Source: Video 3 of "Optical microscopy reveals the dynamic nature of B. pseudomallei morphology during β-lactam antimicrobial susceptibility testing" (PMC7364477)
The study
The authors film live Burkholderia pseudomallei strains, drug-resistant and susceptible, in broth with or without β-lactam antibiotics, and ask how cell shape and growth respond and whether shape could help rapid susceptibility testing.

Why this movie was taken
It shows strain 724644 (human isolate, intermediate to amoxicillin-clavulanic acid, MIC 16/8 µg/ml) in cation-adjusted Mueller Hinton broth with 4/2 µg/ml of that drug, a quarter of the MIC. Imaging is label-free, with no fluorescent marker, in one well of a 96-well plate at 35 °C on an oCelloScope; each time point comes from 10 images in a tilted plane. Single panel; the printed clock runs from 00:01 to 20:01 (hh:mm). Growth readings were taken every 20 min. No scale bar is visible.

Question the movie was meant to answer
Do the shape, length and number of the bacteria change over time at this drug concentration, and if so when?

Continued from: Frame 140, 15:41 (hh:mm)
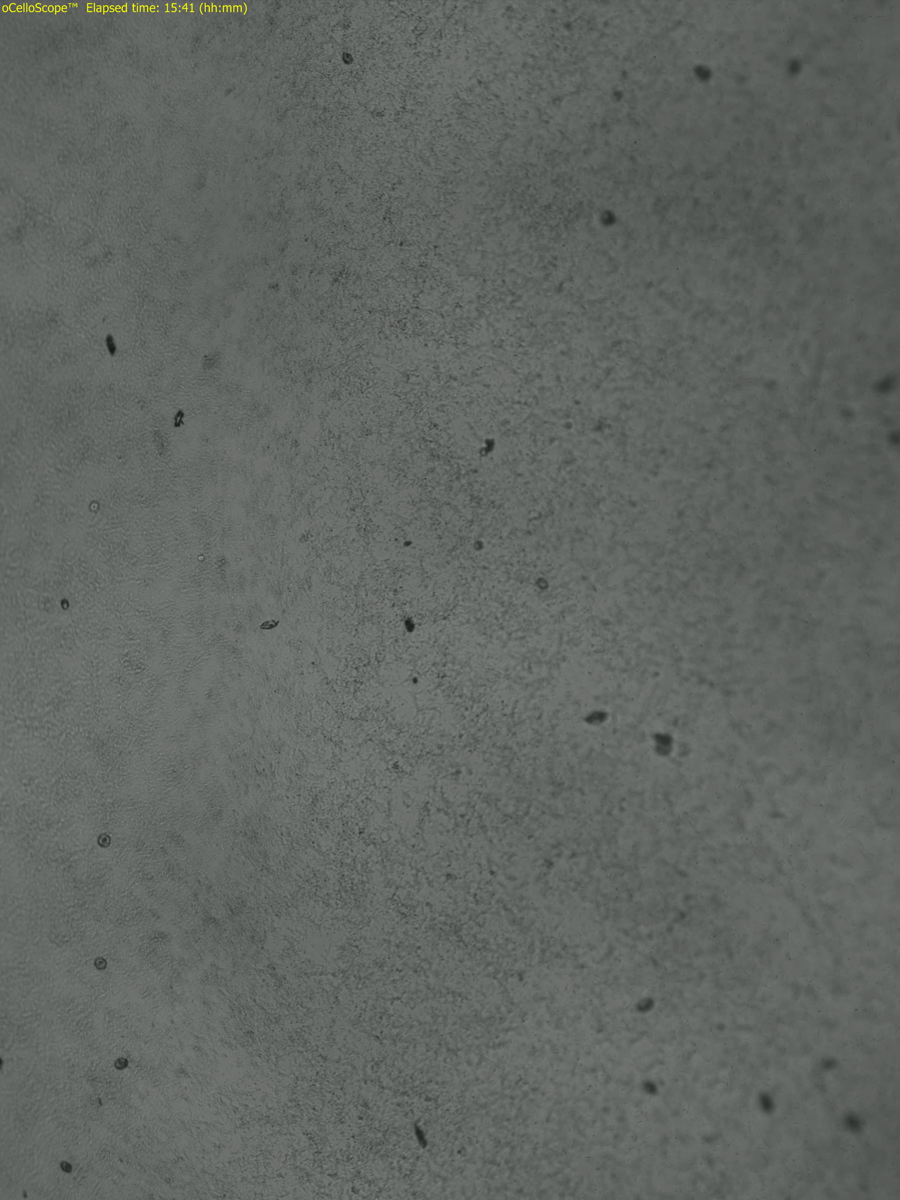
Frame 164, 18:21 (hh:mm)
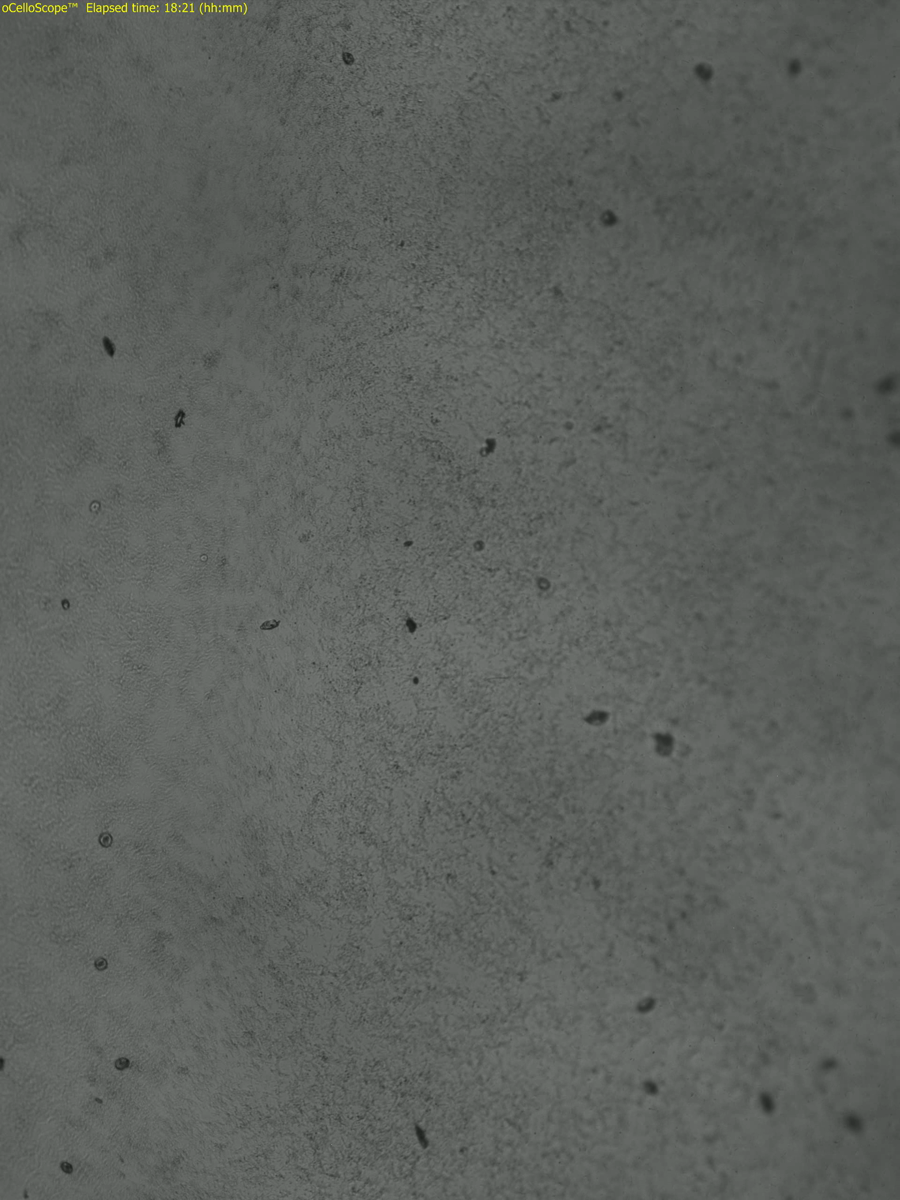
The population is holding in what looks like stationary phase. Shading deepens by only about 5% over these 160 minutes, evenly across the mat, and the floor film keeps its grain and its clumps. New mass is therefore small or balanced by loss, probably because oxygen or usable amino acids are limiting rather than because the drug has regained control. There is no clearing to suggest mass lysis, but dead, intact cells would scatter light too, so viability is unknown.

The compact bodies do not multiply. They enlarge by only about a seventh, mostly in the first two hours, so the growth seen earlier is coming to an end. One spindle-shaped body tilts slightly while keeping its outline, as a rigid, loosely held particle would; this modestly favours crystals over cells. Growth that slows to arrest suggests that the precipitating ions ran down. In other work, *Burkholderia* mutants unable to make oxalate collapse in stationary phase as ammonia raises the pH (PMC5028181); the absence of visible collapse fits oxalate protection but does not demonstrate it.

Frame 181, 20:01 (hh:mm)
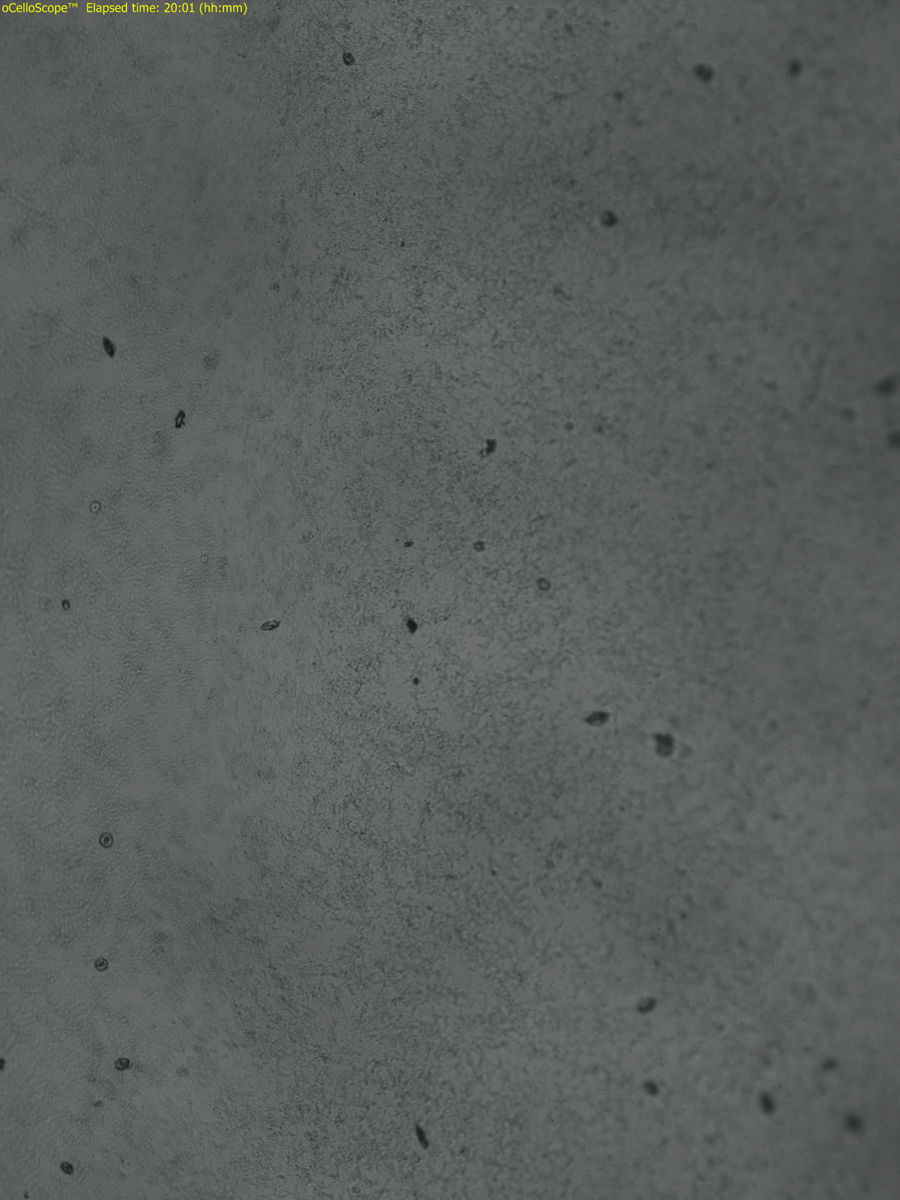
The population stays in its plateau: over these 100 minutes the field loses only about 2% more light and the grain of the floor film does not change. Growth and loss are therefore close to balanced or both nearly stopped, and no late lysis or second round of growth is visible. The compact bodies keep their number, size and outline. If they are crystals, they are neither growing nor dissolving, so the broth chemistry around them is probably close to steady.

For the experiment's question, a quarter of the MIC did not stop this strain from filling the well. Cells settled and lengthened in the first hours, isolated rods stretched severalfold without visible division until about four hours, and long, branching strands were clearest around five hours, before crowding hid individual cells. Drug-free *B. pseudomallei* did not elongate in earlier work on the same instrument (PMC6299660), so a partial, passing block of septation by the drug is the likelier reading. Attached daughters probably contribute, and without a labelled drug-free well of this strain the effect is not proved. Whether the final cells are short, filamentous or alive remains unreadable here.

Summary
*B. pseudomallei* grows by inserting side-wall peptidoglycan and divides by building a septum. Amoxicillin inhibits the penicillin-binding proteins that do both, while PenA destroys the drug unless clavulanate blocks it. At a quarter of the MIC, wall synthesis continued. For the first 100 minutes sparse specks mainly settled onto the well floor; they then became rods by 02:41. From about 02:20, isolated rods lengthened two- to threefold in 80 minutes, some about fourfold, usually as smooth strands without a visible break. By 05:21 they formed long, kinked, branching networks, probably filaments mixed with attached daughters. By 08:01 these had merged into a nearly continuous mat. The field then darkened to about 13:20 as suspended cells accumulated; a dense patch built over one part of the mat from about 08:20 and dispersed by 12:20. Compact bodies, possibly crystals, appeared from about 13:20, reached their full number by 14:20 and enlarged ever more slowly until about 18:00. Shading changed little after that, consistent with stationary phase. PenA surviving or outlasting clavulanate could explain the growth, but neither enzyme nor drug was measured. I saw no mass lysis.

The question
Partly answered. Attached number rises at first mostly by settling; cell mass then clearly grows, with covered area up about sevenfold between 02:41 and 05:21, a mat by 08:01 and a dense culture by 10:41. Length and shape also change, from specks through rods to long, branching strands, most clearly between 02:20 and 05:21. Tracked rods suggest that elongation outran division, but unresolved septa leave chains possible. In earlier work drug-free cells did not elongate and amoxicillin-clavulanate made filaments (PMC6299660), so a drug effect is likely. It is not proved here, because no well is labelled as the drug-free control of this strain. After about 08:00 crowding hides individual cells, so a return to short rods is possible but unproven. Late shading measures neither cell number nor viability.

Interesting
1. Compact bodies appear in one burst from about 13:20 to 14:20, enlarge at a falling pace, then stop. Another turbid well of the study, whose cells stayed short, does the same, so the cause is probably dense-culture chemistry rather than the drug response. They could be calcium oxalate or magnesium-ammonium phosphate. I am moderately sure they are mineral, unsure which. Test with polarised light, Raman spectroscopy, pH readings and an oxalate-deficient mutant.

2. Single rods stretch into smooth strands while neighbours stay short, and then join branching networks by 05:21. Partial septation block, incomplete separation or early biofilm could explain this. I am fairly sure of local elongation, less sure of the cause. Test with membrane and DNA stains, matrix stains and a drug-free well; septa and spaced nucleoids would distinguish chains from filaments.

3. A dense patch of shade builds over a fixed mat from about 08:20 and disperses by 12:20; the round shadow present from the start is a fixed background. Suspended cells may be swimming toward oxygen or carried by convection. I am moderately sure of a mobile cloud, and have low confidence in the cause. Test with side-view imaging, oxygen sensors and a non-flagellated mutant.

